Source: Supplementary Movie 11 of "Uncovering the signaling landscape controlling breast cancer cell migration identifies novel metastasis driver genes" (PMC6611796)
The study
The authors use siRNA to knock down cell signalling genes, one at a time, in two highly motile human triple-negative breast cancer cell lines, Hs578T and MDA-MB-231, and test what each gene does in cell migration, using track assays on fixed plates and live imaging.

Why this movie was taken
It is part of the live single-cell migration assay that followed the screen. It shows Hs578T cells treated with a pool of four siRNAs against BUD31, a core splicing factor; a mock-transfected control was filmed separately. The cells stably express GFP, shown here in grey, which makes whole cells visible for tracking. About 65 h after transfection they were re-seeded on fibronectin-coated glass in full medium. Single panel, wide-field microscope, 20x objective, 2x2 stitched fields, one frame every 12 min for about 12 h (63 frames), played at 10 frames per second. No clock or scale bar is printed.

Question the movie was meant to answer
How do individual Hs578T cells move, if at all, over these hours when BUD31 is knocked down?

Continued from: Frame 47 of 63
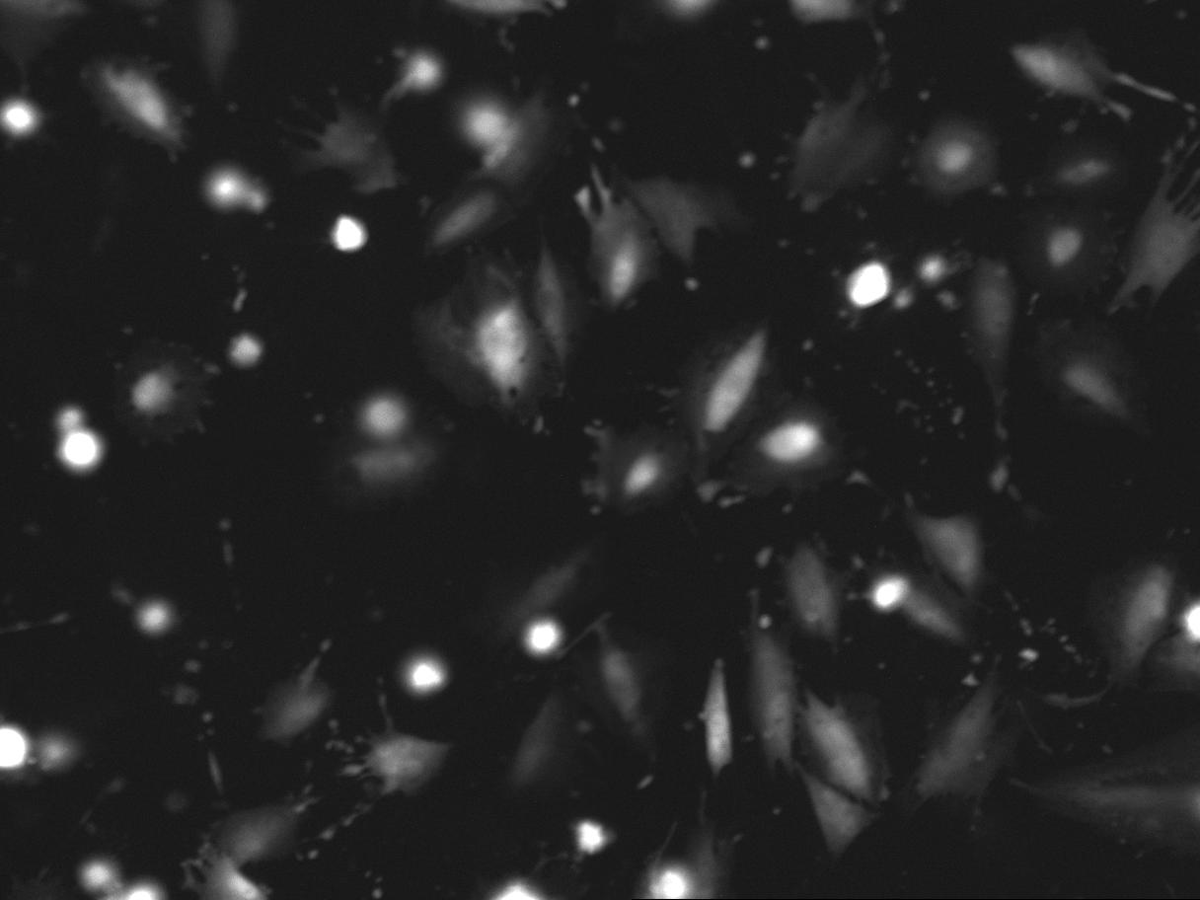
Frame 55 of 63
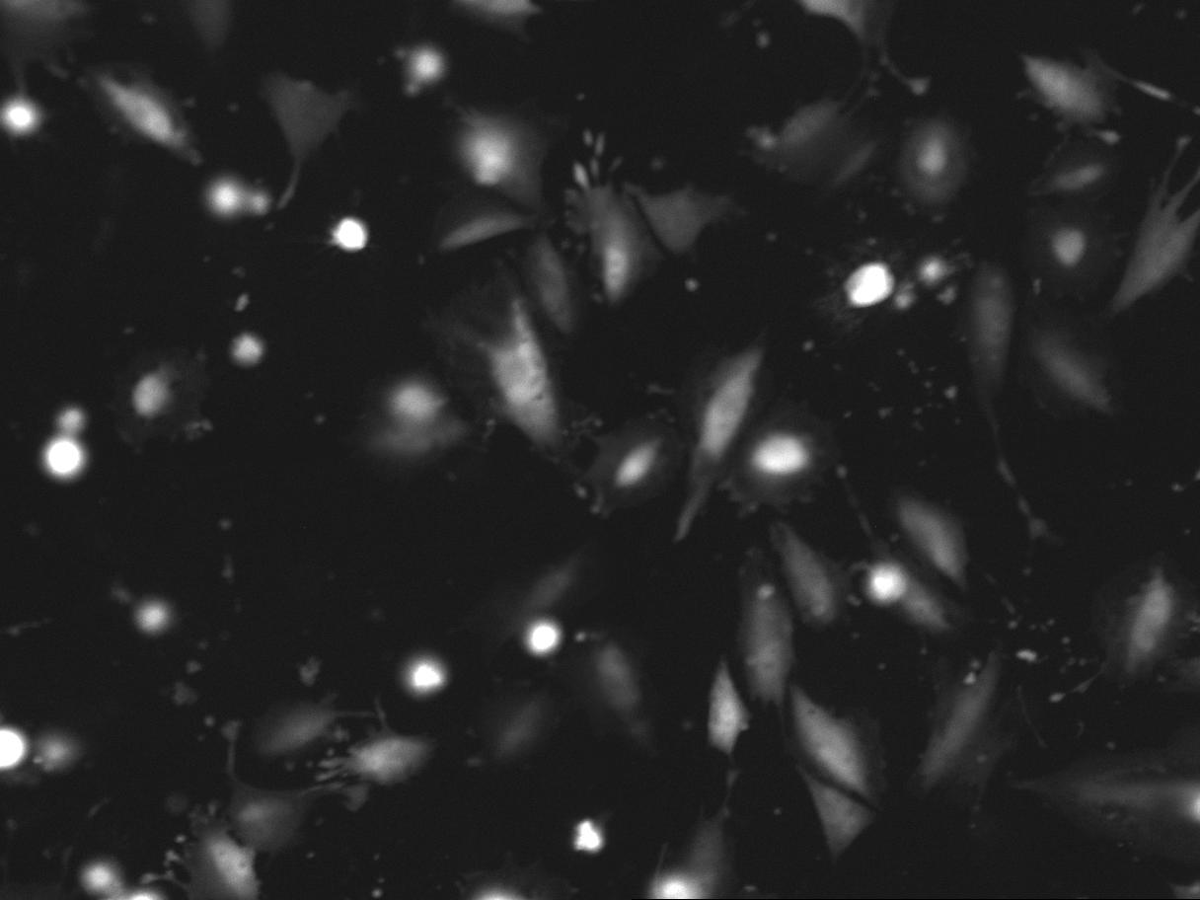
Protrusion and polarisation dominate these 96 minutes: attached cells keep reshaping, and none clearly collapses into a sphere. The broad central cell draws in much of its wide margin and becomes kite-shaped, but its body shifts by only a fraction of its length. Contraction can therefore set a long axis without producing sustained travel. Its spindle-shaped neighbour pushes out a thick, tapering process and scarcely follows it.

Rear release is clearest in the cell with finger-like processes. These consolidate into one long arm that then breaks up into membrane beads, while the body hardly moves. A flat cell near the upper edge does better, advancing about half its length behind a smooth front and drawing its rear into a tail, as in ordinary crawling.

The thin cell's thread lengthens to a new foot beyond the old one, so its tip is still protruding and regripping although the body does not follow. The small cell that had collapsed near the lower edge briefly bristles with short points, then becomes a lumpy, compact body, which may be apoptotic blebbing. Most bright spheres persist without dividing, consistent with lasting arrest, poor attachment or death.

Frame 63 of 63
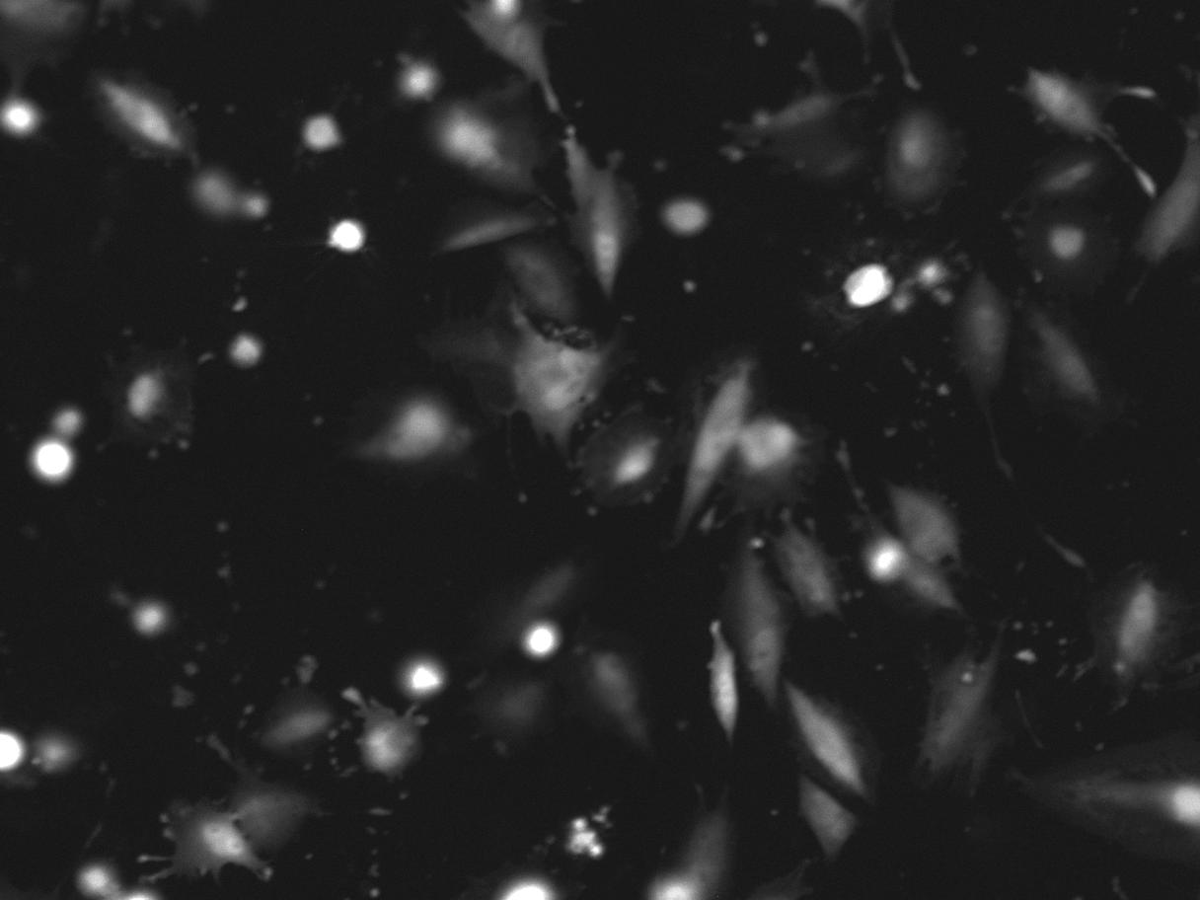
Adhesion loss resumes over these last 96 minutes, and even a competent crawler succumbs. The flat cell that had advanced behind a smooth front stays spread for about 24 minutes, then narrows and contracts to a compact body within about 36 minutes and ends nearly round. The flat cell beside the finger-process cell collapses within about 24 minutes, then becomes oval. Near the lower edge, the small cell that had collapsed about three hours earlier breaks into a cluster of lobes, the clearest sign of apoptosis so far, so rounding was terminal for it. A sphere that had rounded up near the upper-left spindle swells and loses about a third of its GFP signal, perhaps as its membrane starts to leak. By contrast, a bright, fringed cell dims and broadens against its spindle-shaped neighbour with little loss of total signal, suggesting it is flattening.

Actin still drives protrusion: the kite-shaped cell pushes a broad lamella toward its neighbour within about 24 minutes, and its edge becomes ruffled and pitted. A cell enters from the upper edge, trailing or extending a long process. The thin cell's thread thins to a faint strand as its foot creeps farther out, yet the body hardly follows.

Across the 12 hours, most cells remodel without sustained travel. In the mock-transfected movie cells cover three to four times more ground and round cells divide and re-spread, so the knockdown probably impairs both motility and health.

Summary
Hs578T cells crawl by coupling actin-driven protrusion, integrin grip on fibronectin and actomyosin contraction that moves the body and frees the rear. After BUD31 knockdown these steps still run, but seldom combine into sustained travel. In the first hour cells remodelled their edges with little displacement. By about 2.2 h (frame 12) attached cells were collapsing into spheres within 12-24 min, while the small central cell reversed its protrusions almost in place. Two rounded cells then faded in place (about 1-2 h and 3-4 h), probably by membrane rupture. Some cells did crawl: between about 3.8 and 6 h (frames 20-31) a flat cell came in over the upper edge, apparently carrying a sphere, and moved on without it. More cells rounded around 5-6 h, and sporadic collapses continued to about 9 h. Protrusion and tail breakage dominated to 10.8 h (frame 55). Over the last 1.6 h a good crawler rounded, and a cell that had collapsed about three hours earlier broke into lobes, probably by apoptosis. No clear division was seen, and many spheres persisted.

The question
Most spread cells stay within about one body length of their start over 12.4 h, changing shape, switching protrusions and pulling back tails. Frames 1, 12, 31, 47 and 63 show this: the spindle near the upper-left corner and several broad cells remain nearly in place. A minority advance half a length to a few body widths in short bouts (frames 17-31 and 39-55). Some round cells also shift without spreading, by drifting or, in at least two cases, probably by riding on a crawling neighbour. Tracked the same way, cells in the mock-transfected movie move about four times farther per hour and three times farther over six hours, and hold their direction better. The knockdown population is therefore much less motile. This compares one field per condition, and the control field is more crowded. It still cannot separate a direct migration defect from poor health, since many knockdown cells round up and some die.

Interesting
First, cells round abruptly and often stay round for hours without dividing. In the control, two round cells followed closely divide within about half an hour and their daughters re-spread, so ordinary mitosis does not explain the long-lived spheres. BUD31 loss causes apoptosis in ovarian cancer cells (PMC9587234), and in other models disturbs splicing of the cohesion factor sororin (PMC7919097), so death and mitotic arrest are both plausible. Two spheres that fade and one that fragments favour death in at least those cells; for the rest the cause is uncertain. Histone-labelled chromatin plus a live caspase reporter and a membrane-impermeant dye would separate these fates.

Second, cells extend long processes to new feet, but their bodies do not follow. Adhesions may grip at the tip yet transmit too little traction, or competing protrusions may cancel out. I am fairly confident of the behaviour, not the mechanism. Paxillin imaging with traction force microscopy, in control, knockdown and siRNA-resistant BUD31 rescue cells, would test it.

Third, retracting tails break into GFP-containing beads left on the substrate. They could be simple membrane remnants or migrasome-like bodies, which in other cells form as swellings on retraction fibres (PMC9950420). Their origin is clear in some tails, but their identity is a guess; tetraspanin labelling and electron microscopy, compared with control cells, would help.

